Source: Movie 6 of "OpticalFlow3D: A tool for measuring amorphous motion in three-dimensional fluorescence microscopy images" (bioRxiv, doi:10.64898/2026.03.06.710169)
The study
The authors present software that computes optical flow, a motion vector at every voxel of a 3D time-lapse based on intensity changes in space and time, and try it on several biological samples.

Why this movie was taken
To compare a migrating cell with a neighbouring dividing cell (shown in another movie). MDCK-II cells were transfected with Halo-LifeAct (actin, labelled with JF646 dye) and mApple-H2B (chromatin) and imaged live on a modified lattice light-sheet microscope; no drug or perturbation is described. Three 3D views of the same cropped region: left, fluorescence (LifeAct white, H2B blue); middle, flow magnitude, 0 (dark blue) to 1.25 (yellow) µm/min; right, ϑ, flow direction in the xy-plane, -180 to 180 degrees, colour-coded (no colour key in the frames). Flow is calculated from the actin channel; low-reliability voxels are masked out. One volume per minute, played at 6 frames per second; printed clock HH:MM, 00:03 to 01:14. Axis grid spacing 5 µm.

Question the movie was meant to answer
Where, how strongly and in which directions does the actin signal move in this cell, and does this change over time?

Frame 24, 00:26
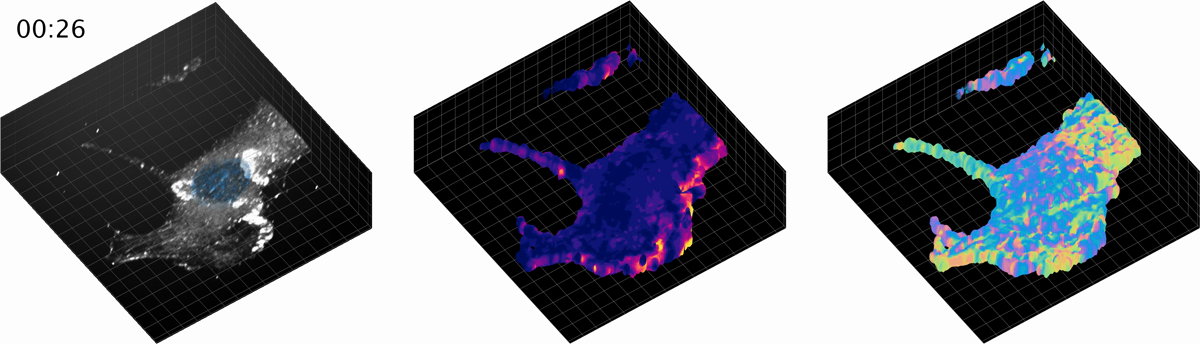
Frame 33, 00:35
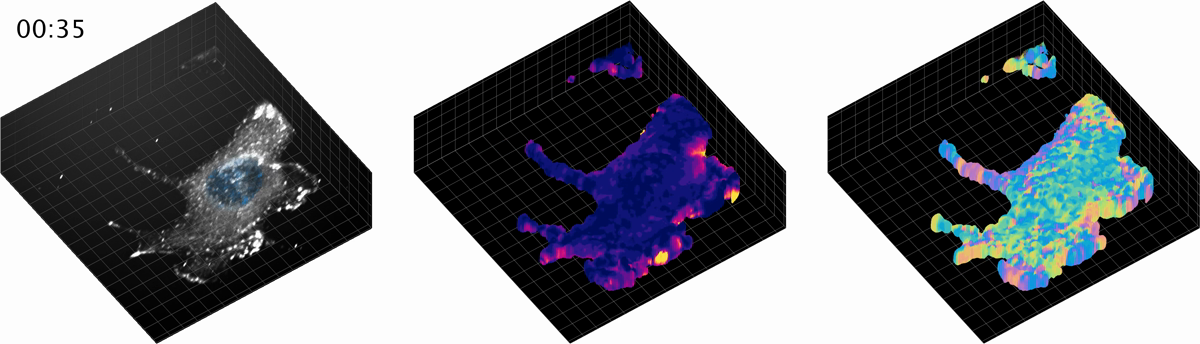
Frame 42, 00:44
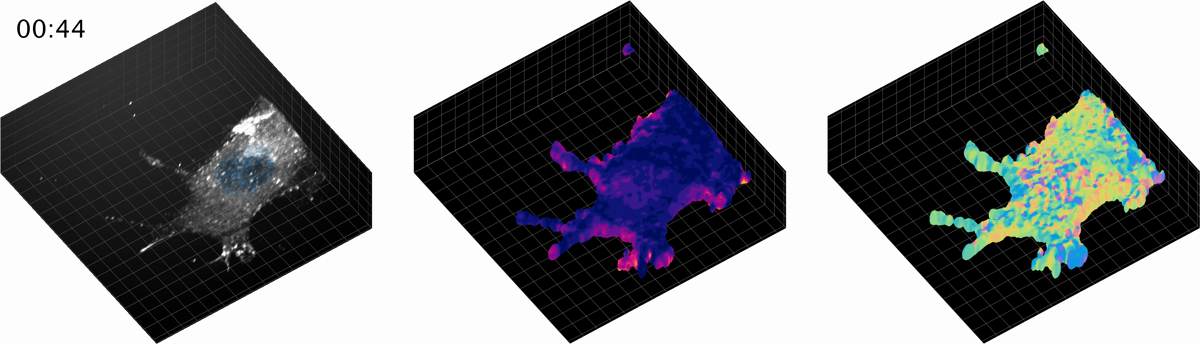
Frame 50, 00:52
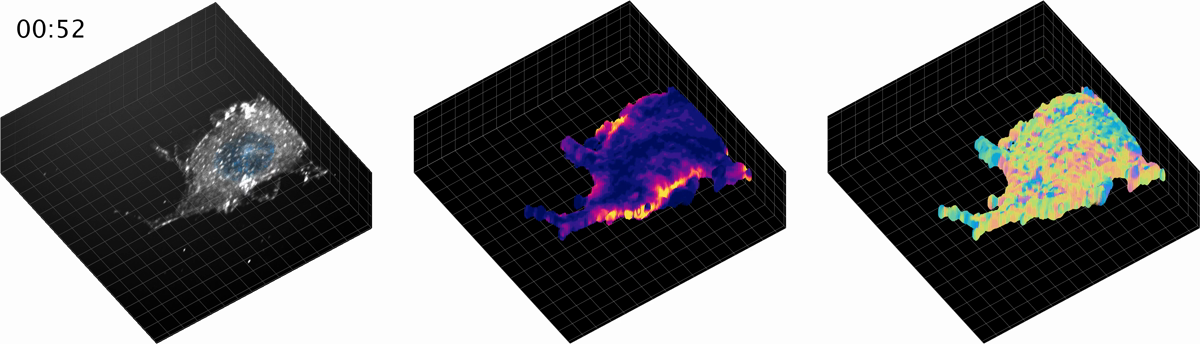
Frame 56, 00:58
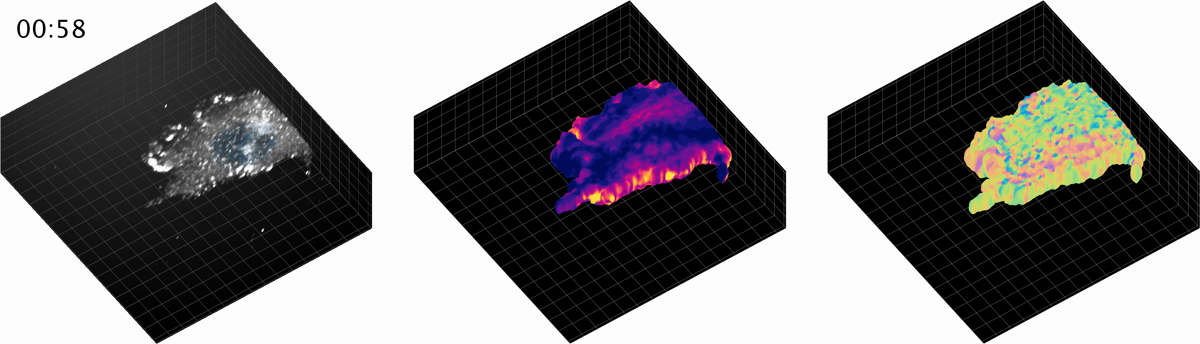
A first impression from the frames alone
The path of each travelling actin band predicts where the next protrusion forms. Seen: the bands of about 00:27 to 00:35 and 00:36 to 00:43 sweep into the end that becomes the broad front. The next band, about 00:46 to 00:49, instead moves toward the thin-fibre flank, where a rounded lobe grows at about 00:53 to 00:57. So the band direction changes and the later protrusion site changes with it. Established: circular dorsal ruffles have been linked to later lamellipodia in other cells. Inference: the bands may deliver or prime protrusive machinery (actin, Rac regulators, membrane) and so steer the cell. One cell cannot separate cause from a shared upstream cue, and the cropped front hides part of the outcome.

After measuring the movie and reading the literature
Actin bands do not clearly predict protrusion sites
In one crawling kidney cell, bright actin bands sweep around the nucleus at roughly the same time as the nearby cell edge pushes in and out, but the bands' paths did not foretell where the edge would move next: of six band events that could be scored, only two were followed by outward movement and three were followed by retraction.

This rests on one cell. The tests that matter for steering (many cells, a Rac or PIP3 sensor, a local block) cannot be run here, and the test that could be run, event by event, did not support prediction.

A single MDCK-II cell crawls out of a cropped volume while bright LifeAct arcs sweep over it. The first reader proposed that each arc's path foretells the next protrusion: two bands go to the far end, a third to the thin-fibre flank, and a lobe then grows there.

The arcs are real. I flattened the oblique view onto its 5 um grid and measured bright actin and edge movement in 10-degree sectors. Band 3 reaches the left of the nucleus at 46-49 min and the adjoining edge advances at about 1 um/min at 51-58 min. This is the one clear case in favour.

The rest is unfavourable. Band 2 had swept to the same flank at 34-41 min. The flank was already protruding at 36-39 and 44-47 min, in pulses recurring every 7-8 min. Band 3 continued to the lower-left edge, which kept retracting. The far end is cropped, so its outcome cannot be scored. Of 6 interior band events, 2 were followed by outward movement and 3 by retraction; the mean was within chance. Of 9 rim events, 3 and 2, with a mean just above chance.

Which comes first is unresolved. Edge velocity correlates best with actin 2 min later (rim r 0.47; interior 0.32), stable for the rim across thresholds. But relative to band onset, peak edge velocity comes later in 4 of 6 interior and 6 of 9 rim events, and edge position lags actin by 1 min or, at lobe and flank, 8 min. The 8-min lag matches the pulse period and may be the next cycle, but it also fits priming. I therefore withdraw any claim that the edge leads.

The simplest account is a recurring ruffle-and-protrusion wave, concurrent at edge and interior, on a slow turn of the cell. Along the lower edge it makes a clear diagonal at 13-32 min. Dorsal location and mechanism are inferred; tall ruffles are displaced by the oblique view, which weakens flank timing.

The paper mentions only protrusion extension and retraction and plots magnitude and vertical direction. Orbiting dorsal ruffles are known, and dorsal ruffles preceding lamellipodia by 105 s as a steering device are published. What is left is a modest, one-cell case where bands do not clearly predict protrusion. No other movie opened can test it.

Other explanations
1. Bands prime or predict the next protrusion (first reader). FOR: the lobe at 51-58 min follows band 3 (1 clear case); 2 of 6 interior events followed by >+0.3 um/min; peak velocity after onset in 4 of 6 and 6 of 9 events; edge position lags +1 or +8 min; published precedent. AGAINST: 3 of 6 interior events followed by retraction, mean within null, flank protruding from 36 min, pulses recur every 7-8 min so a +8 lag can be the next cycle. About 0.12.
2. Slow repolarisation or another shared cue alone: the lower-left edge retracts throughout 39-62 min, starting before band 3, while the thin-fibre side gains. Compatible with the best explanation. About 0.18 alone.
3. Rendering: tall ruffles are displaced about 0.9 um per um of height toward about 55 deg, so flank bulges at 37-41 and 46-48 min may be height rather than advance. Cannot be excluded without the raw volume; left and lower sectors are less exposed. About 0.05 as the whole account.
4. Edge leads band by 1-2 min (my first reading). Velocity correlation supports it; position correlation and event alignment contradict it. A velocity naturally peaks before brightness at full extension. About 0.05.

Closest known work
Nearest: PMC5902610 (opened), Corallino 2018: travelling and recurrent circular dorsal ruffles, proposed to steer cells, precede lamellipodia by about 105 s in RAB35-expressing fibroblasts (30 cells x 3, with perturbation); some move 'in synchrony with the extended protrusion'. Same: waves linked to edge protrusion; the first reader's idea is already there. Differs: cell type, stimulus, sample size. Left as new: only that in one unstimulated MDCK-II cell the link looks concurrent and not predictive.
PMC4289068 (opened), Bernitt 2015: ruffles orbiting the nucleus, spirals, period about 6 min; fibroblasts; usually avoid the nucleus.
PMC6705860 (opened): in microglia edge ruffles go with turns, dorsal waves with runs; faster time scale.
PMC6413885 (opened): cortical waves organise protrusions in Dictyostelium.
PMC5481797, PMC8042924, PMC8355319: search results only, not opened.

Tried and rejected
My first conclusion, that the edge leads the band by 1-2 min, was withdrawn after the event and edge-position tests. Flow-panel outline alone: wider than the fluorescence (which is 68-79% of it) and possibly time-smoothed; a fluorescence outline was added. First band threshold merged with perinuclear haze and gave an unreliable lag of -8. Blob tracking was dominated by the bright cropped end; angular centroids used instead. Sector bootstrap is not independent evidence, since neighbouring sectors share events. Wave slopes include a few frames where another sector was the maximum. Saturation at most about 4% in sampled frames; brightness is not a simple bleaching decline (median 87, 57, 80).

